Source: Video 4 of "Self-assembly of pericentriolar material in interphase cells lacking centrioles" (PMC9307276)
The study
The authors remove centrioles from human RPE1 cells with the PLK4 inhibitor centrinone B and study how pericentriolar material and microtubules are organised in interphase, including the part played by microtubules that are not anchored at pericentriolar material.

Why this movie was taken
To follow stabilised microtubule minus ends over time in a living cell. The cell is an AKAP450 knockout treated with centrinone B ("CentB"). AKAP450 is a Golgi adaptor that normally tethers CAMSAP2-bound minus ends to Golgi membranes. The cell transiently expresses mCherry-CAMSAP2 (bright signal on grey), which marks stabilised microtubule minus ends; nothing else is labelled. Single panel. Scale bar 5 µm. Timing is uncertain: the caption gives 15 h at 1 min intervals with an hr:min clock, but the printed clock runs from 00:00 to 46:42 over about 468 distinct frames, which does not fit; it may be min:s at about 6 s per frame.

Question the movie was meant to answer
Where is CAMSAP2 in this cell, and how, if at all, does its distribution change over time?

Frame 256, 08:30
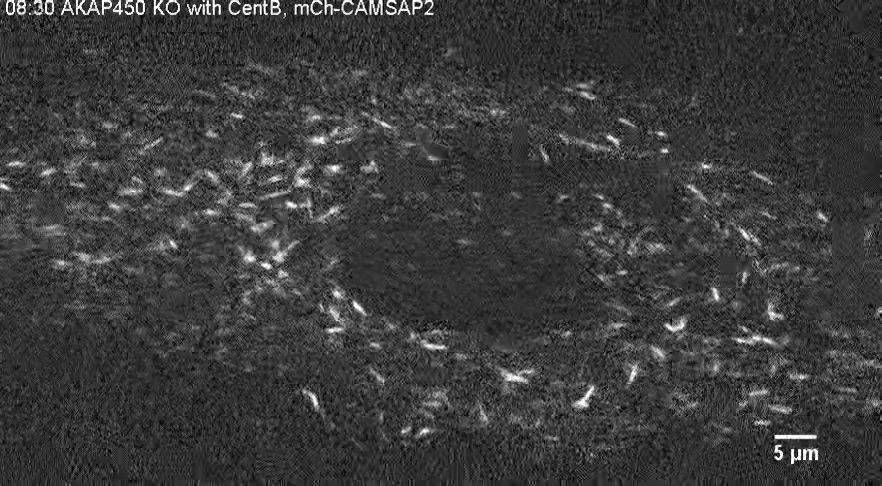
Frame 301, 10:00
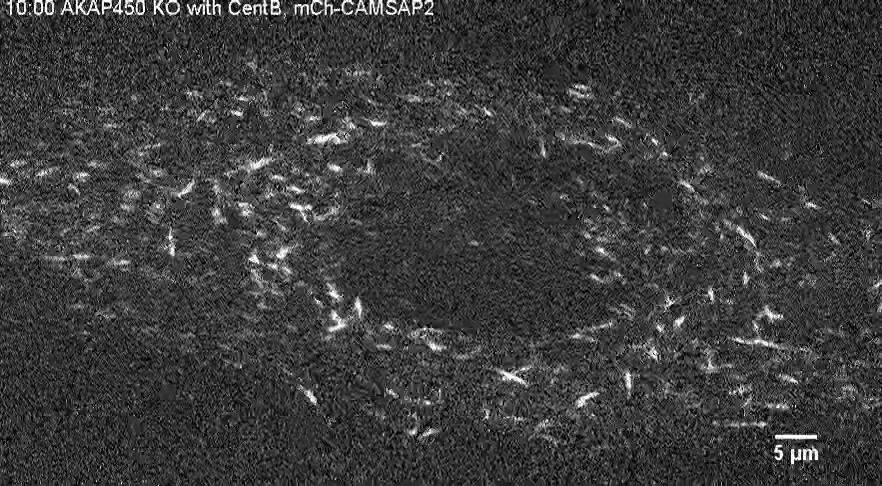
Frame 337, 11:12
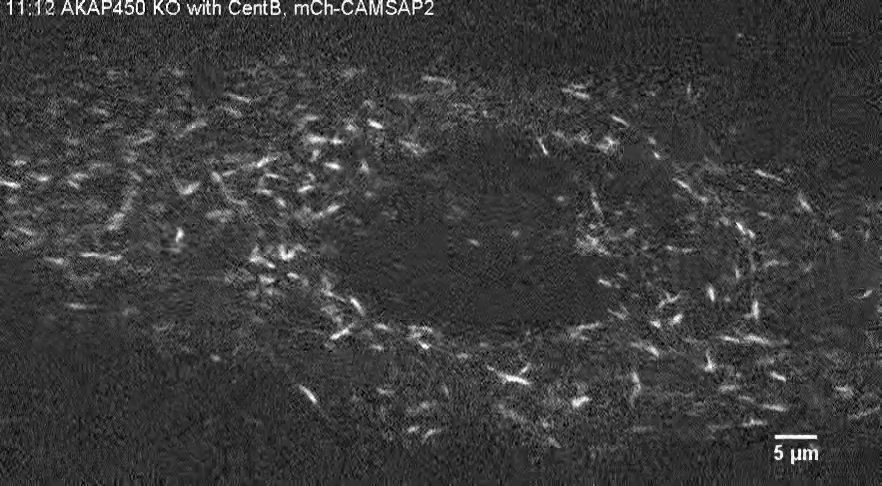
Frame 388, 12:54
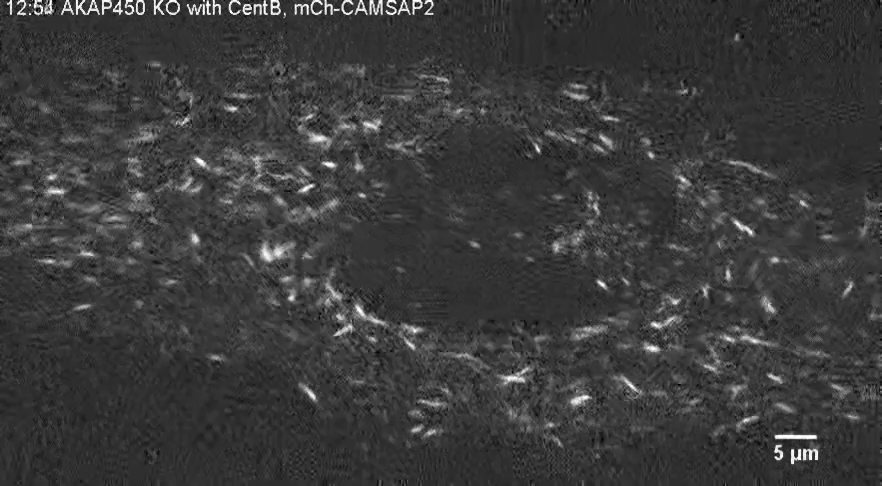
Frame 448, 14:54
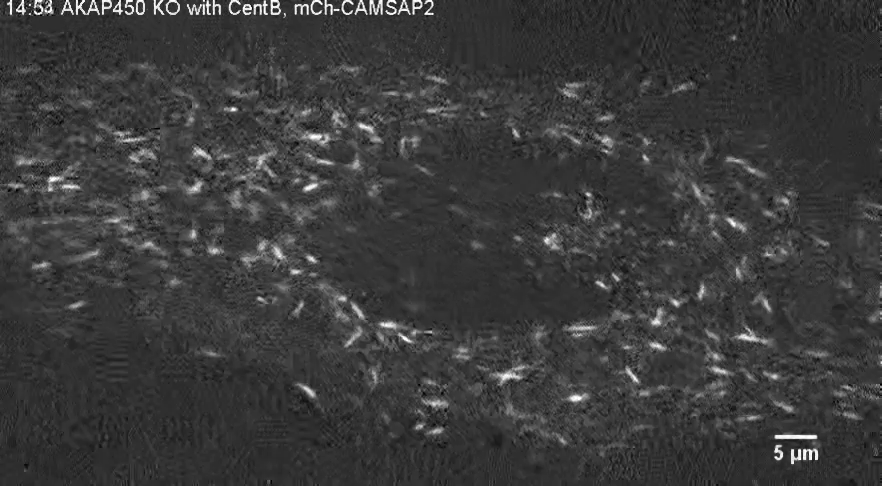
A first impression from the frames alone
One minus-end site stays fixed for most of the movie, and the nucleus advances until its tip meets it. Seen: from about 08:30 to the end, some CAMSAP2 signal always occupies almost the same spot, within roughly 1-2 µm. It appears in turn as a star, patch, short upright pieces, oblique strand, ring and finally one short piece. Meanwhile surrounding stretches disappear and the nuclear outline advances about 6 µm toward it. By about 40:54 the spot lies at the nuclear tip, with strands leading away from it along both sides of the nucleus. The notes treat the site and the nuclear shift separately. Inference: the site could be a weak acentriolar microtubule organiser that holds few CAMSAP2 ends but anchors others that are not marked. From other work, dynein on the nuclear envelope can pull a nucleus toward microtubule minus ends, so the nucleus could be moving to this site. The fixed point could instead be an obstacle where the nuclear edge collects microtubules, and the meeting could be coincidence in one cell.

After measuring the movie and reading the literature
Nucleus drifts up to a long-lived microtubule spot
In one cell without centrioles, a long-lived cluster of stabilised microtubule ends dwindles to a single spot and the nucleus closes on it, but much of the surrounding cytoplasm drifts the same way and other spots last as long, so the movie does not show that the spot organises microtubules or draws the nucleus.

The cell has lost its centrioles and the Golgi adaptor AKAP450, so stabilised microtubule minus ends, marked by CAMSAP2, are scattered. The first reader saw one occupied site that the nucleus approaches and suggested an organiser pulling the nucleus. Everything below is one site in one cell. Tests of that mechanism (PCM, EB3, dynein inhibition, more cells) cannot be run here, and no other movie shows CAMSAP2 in this genotype.

The site is real. CAMSAP2 signal can be followed from 08:30 to the end, and a 1 µm circle is occupied 94.5% of the time, while a group of pieces dwindles to one. None of 57 nearby sparse tiles matches it, but 4 of 122 in the left cytoplasm do, as do 5-28% of 160 spots in the whole cell, depending on criteria. Only 9 of 177 tracks, however, are both persistent and confined. Persistence in general agrees with the authors' statement that CAMSAP2 ends are almost stationary.

'Fixed' needs correcting: the site moves left 2.4 µm between frames 394 and 1372, as does the left cytoplasm (2.7 µm, interval 1.5-3.5). The nuclear approach is real: the centroid moves about 5.4 µm, the tip about 10 µm and the gap closes from 7.9 to 1.0 µm, nearer the end than 40:54. But over that interval CAMSAP2 spots right of, above and over the nucleus move left 5.1, 6.2 and 4.3 µm; those below do not. The nucleus thus moves with much of its surroundings and catches up with slower cytoplasm ahead. What drives this is untested, and co-movement alone does not rule out pulling.

Two tests did not favour my reading. The lack of convergence on the site carries no weight, because the same measure failed to detect the induced clustering in Video 8. And the radial look of late strands is stronger than at most other rim positions (equalled by 0 of 33 to 8 of 37), so draping along the rim is not an established explanation; a pointed pole may differ, untested. Earlier, strands were tangential.

The source paper finds dispersed pericentriolar material in nearly all cells of this genotype (also), which makes one dominant organiser unlikely without excluding it here. The closest opened work is the source itself; what remains new is a single meeting. The best account, at about 0.70, is coincidence of long-lived minus ends with a drifting nucleus; an anchored obstacle is next (0.14). Interest is low. CAMSAP2 imaged with PCM, EB3 and a nuclear marker in many cells would decide.

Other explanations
1. Weak acentriolar organiser that draws the nucleus through dynein (about 0.07). For: local persistence; pointed tip ends there; radial order appears late and exceeds most rim spots. Against: tangential early, fading signal, and cytoplasm behind and above moves the same way. Neighbours showed no convergence (+0.07±0.09 µm per 2 min, n=77, outward positive; random centres -0.02±0.07), but this is uninformative: the same measure did not separate Video 8 after heterodimeriser from before (-0.49±0.17 against -0.68±0.18). In the source paper about 97% of 300 such cells (read from the bar; control siRNA) have dispersed PCM.
2. Obstacle or anchored structure that holds microtubules, met by the nucleus by chance (about 0.14). For: 0 of 57 nearby tiles match; gaps under 1 min. Against: the site travels with the cytoplasm; similar spots exist elsewhere. Not excluded.
3. CAMSAP2 bundle retaining PCM (about 0.04). For: the paper shows pericentrin near bundles in mCherry-CAMSAP2-overexpressing AKAP450 KO cells; early multi-piece cluster. Against: short dispersed stretches, fading site.
4. Stage drift or tracking artefact as full explanation (about 0.05). Uneven displacements (bottom 0.5, top 6.2 µm) argue against pure stage drift; partial drift is possible. A succession of different pieces within the site is seen.

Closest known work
Nearest: PMC9307276 (source, opened in passages). Same movie; near-stationary CAMSAP2 ends reported. Left as new: only the measured site, its decline, and its meeting with a drifting nucleus in one cell.
PMC5898915 (opened in passages): endothelial cells; centrosome loss does not stop migration; AKAP450 or MMG depletion displaces CAMSAP2 from the Golgi and impairs directionality. No spot-nucleus encounter in the passages read.
PMC9239687 (opened in passages): CAMSAP2-tubulin condensates organise asters in vitro; no nucleus.
PMC4790857 (opened in passages): microtubule pinning points in LLC-PK1 cells, typical lifetime under 1 min; much shorter lived.
PMC7759381 (abstract opening only): microtubules, organelles and actin co-move in frog egg extract.
PMC3972233 (abstract opening only): nuclear motility in glioma cells depends on cell-line-specific cytoskeletal components.

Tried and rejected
Convergence on the site was dropped as evidence: its positive control in Video 8 after heterodimeriser was indistinguishable from before. The claim that late radial order is just draping at the rim was weakened: most rim spots are less radial. Half-level nuclear profiles failed because spots lie over the nucleus; replaced by a percentile mask (frame 883 failed). A dot outside the cell wandered by about 4 µm in y and is no stage mark. Peak counts at the site were uninformative. Long backward tracks hop and merge, so fixed-circle occupancy was added. Videos 5 and 6 were inspected only.

